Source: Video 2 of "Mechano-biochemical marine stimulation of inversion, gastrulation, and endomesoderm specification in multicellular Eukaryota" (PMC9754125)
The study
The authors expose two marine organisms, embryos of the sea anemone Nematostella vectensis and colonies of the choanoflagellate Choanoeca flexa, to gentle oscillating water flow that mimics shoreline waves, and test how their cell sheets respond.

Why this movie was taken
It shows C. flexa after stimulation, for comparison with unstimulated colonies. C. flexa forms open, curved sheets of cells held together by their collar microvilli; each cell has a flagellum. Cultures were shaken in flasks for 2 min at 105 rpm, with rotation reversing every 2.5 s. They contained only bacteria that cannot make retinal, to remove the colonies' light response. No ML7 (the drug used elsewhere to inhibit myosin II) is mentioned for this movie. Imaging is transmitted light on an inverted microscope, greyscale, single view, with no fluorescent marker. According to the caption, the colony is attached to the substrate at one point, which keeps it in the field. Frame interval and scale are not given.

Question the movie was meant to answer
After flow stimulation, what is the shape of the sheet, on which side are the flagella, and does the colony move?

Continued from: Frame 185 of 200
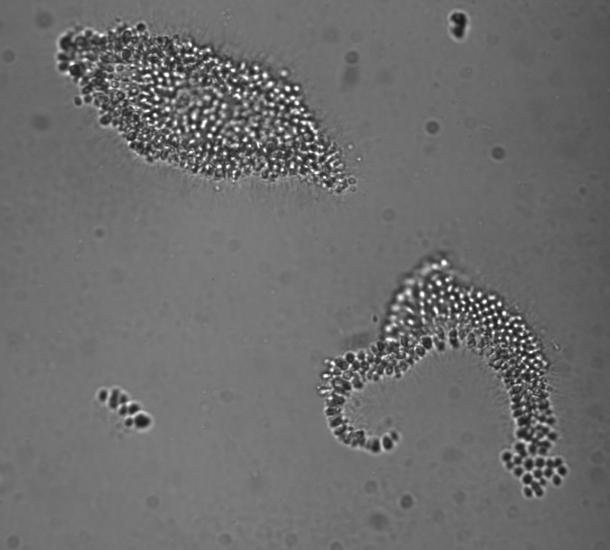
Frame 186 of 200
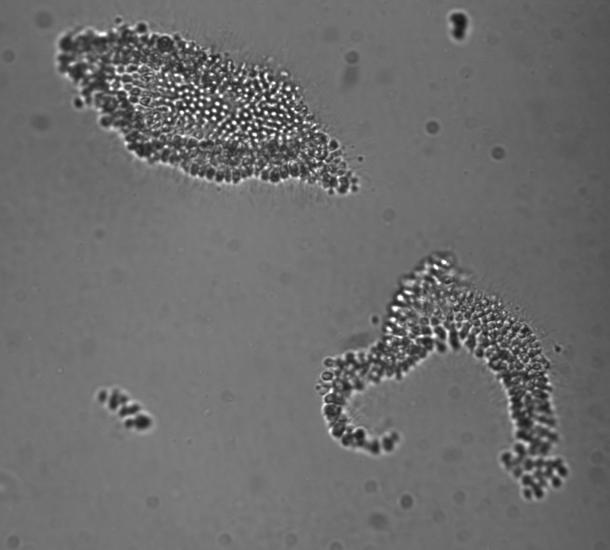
The large colony has no measurable turn over this single step: its anchor stays put and any advance of its free end is too small to separate from the change of focus. This fits the recent slow creep but cannot show whether flagellar thrust has changed.

The refocusing, which alters every colony at once, mainly shows that the inverted architecture persists. Central cells sharpen into an evenly spaced, end-on lattice, while cells along the trailing margin appear as a dark, side-on row, with a blurred band between them where the monolayer probably slopes. Several rim cells have their long axes roughly perpendicular to the margin, and faint flagella-like hairs continue outward beyond them. That alignment suggests that the rim cells' apical ends face outward, as expected if open collars hold the sheet flagella-out.

The neighbour keeps its horseshoe. Its hollow-side hairs fade with the focus change, so their fading is no evidence of inversion.

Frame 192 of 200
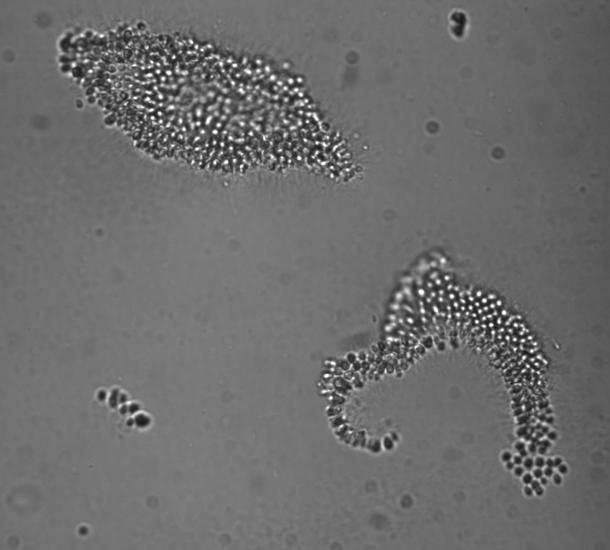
The large colony keeps creeping around its tether in the original direction. Its anchor stays put while its free end, together with the particle beside it, advances about 2 degrees over six frames, with the raft and debris still. The lack of measurable turn in the previous single step was therefore probably not a stop. At roughly a third of the long-run rate, the flagella probably still supply some net torque, mostly cancelled between flanks or resisted by the tether.

Refocusing, which affects both colonies, brings the flagella-like hairs back as a dense comb along the trailing flank, with a fainter fringe on the leading one. As the central cells blur, the bright lattice spreads to the sloping margins, so the domed, flagella-out sheet shows no sign of relaxing.

The neighbour keeps its horseshoe, and faint hairs reappear in its hollow. Its face-on patch is dark and crisp, the arc shows bright points and the upper tip stays blurred, supporting a sheet that rises away from the patch.

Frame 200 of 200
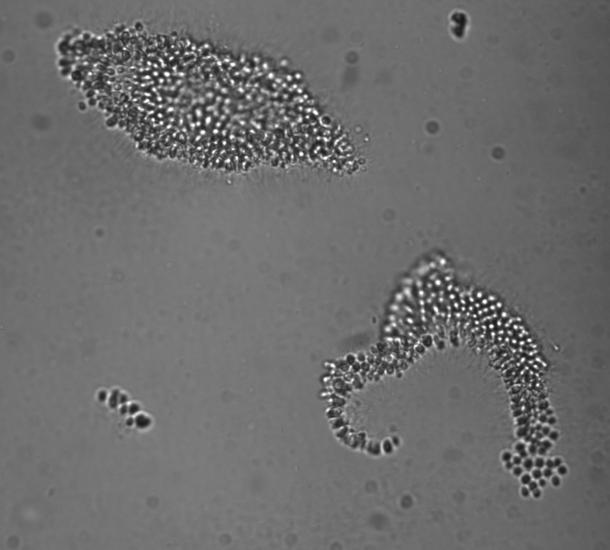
The flagella probably still move the large colony, but only as a slow creep: over eight frames its free end and the particle beside the trailing flank advance about 1 to 2 degrees in the original direction around a nearly fixed anchor. Summed over the movie, the sheet has turned a little under half a circle, about 175 degrees, always one way but with a falling rate: about 1.6 degrees per frame early, near 1 in the middle with a near-stop and a burst, then a full pause and a lasting creep near 0.3. Its domed shape and flagella-like outer fringe persist throughout, and the fringe keeps flickering between frames, so the inverted posture and probably beating outlast the changes in net propulsion. That fits sustained apical contraction, though no actomyosin is visible here, and without a view before shaking the movie alone cannot show that flow caused inversion.

The neighbour keeps its horseshoe and hair-lined hollow; its hooked end and a few cells of the face-on patch shift by less than a cell width, so those parts are not rigidly fixed. A small dark body near the raft leaves quickly while the raft stays still, so it was probably a free swimmer rather than carried by a current.

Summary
*C. flexa* builds a one-cell-thick sheet by joining neighbouring cells collar to collar, so collar geometry probably sets its curvature. In earlier work on the light response, contraction at the cells' apical ends, probably by actomyosin, opened the collars and turned the flagella outward.

The large colony already looks inverted in frame 1. It keeps its length, domed shape and outer fringe of probable flagella to frame 200. Its anchored end stays nearly put relative to nearby objects while the free end sweeps about 175 degrees, always in one direction. The rate falls unevenly: about 1.6 degrees per frame to frame 39, 1.3 to frame 57, then about 1 on average, with a near-stop at frames 89–93 and a burst near 2 at frames 103–109. The turn stalls between about frames 128 and 145, resumes, and slows to a creep near 0.3 by frames 173–200. Flagellar thrust is the likely motor: single beats are not resolved, but the fringe changes from frame to frame throughout, even during the stall. A neighbouring colony, seen almost whole from frame 111, keeps a horseshoe shape with flickering hairs in its hollow; only its hooked end drifts, by about one cell width. Absolute times are unavailable because the frame interval is not given.

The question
The movie answers this partly. After stimulation, the main sheet is a domed monolayer: its centre and rim focus at different heights (frames 152–154, 186–192). Its flagella are most likely on the convex, outer side, since hairs fringe both flanks (frames 1, 83, 120, 173, 192) and flicker there, though without a flagellar marker. The study's companion movie of an unstimulated colony shows a wide cup whose convex rim, when in focus, carries no such fringe. The colony moves: it turns about its tether (frames 1, 58, 111, 154, 200) while nearby objects stay put, after allowing for stage moves. The tether hides its free-swimming speed. No frame precedes shaking, so this movie cannot show that flow caused inversion, nor that contraction did. The apparently flagella-in neighbour suggests that the state was not uniform during imaging.

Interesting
First, the neighbour holds the opposite curvature, with flickering hairs in its hollow and none outside its hook, but a thinner fringe also outside the limb near its flat patch. It may have responded weakly, relaxed sooner or become mixed in orientation. I am moderately confident of flagella-in for the hook and arc, not of the cause. Following individual colonies before, during and after flow, with flagella labelled, would test this.

Second, the large colony slows, stalls and restarts without uncurling and with its fringe still flickering, so posture, beating and net propulsion can separate. The flicker argues against a general halt of beating but does not measure beat rate or force. Opposing flanks may balance, strokes may weaken, or the tether may resist. High-speed imaging, flow tracking and comparison with untethered colonies would distinguish these.

Third, the small raft looks nearly flat, as does the neighbour's end patch, although that patch joins a curved sheet. Bending might need enough cells, or adhesion might resist it locally. This is a guess from two examples. Measuring curvature against cell number on adhesive and non-adhesive surfaces would test it.

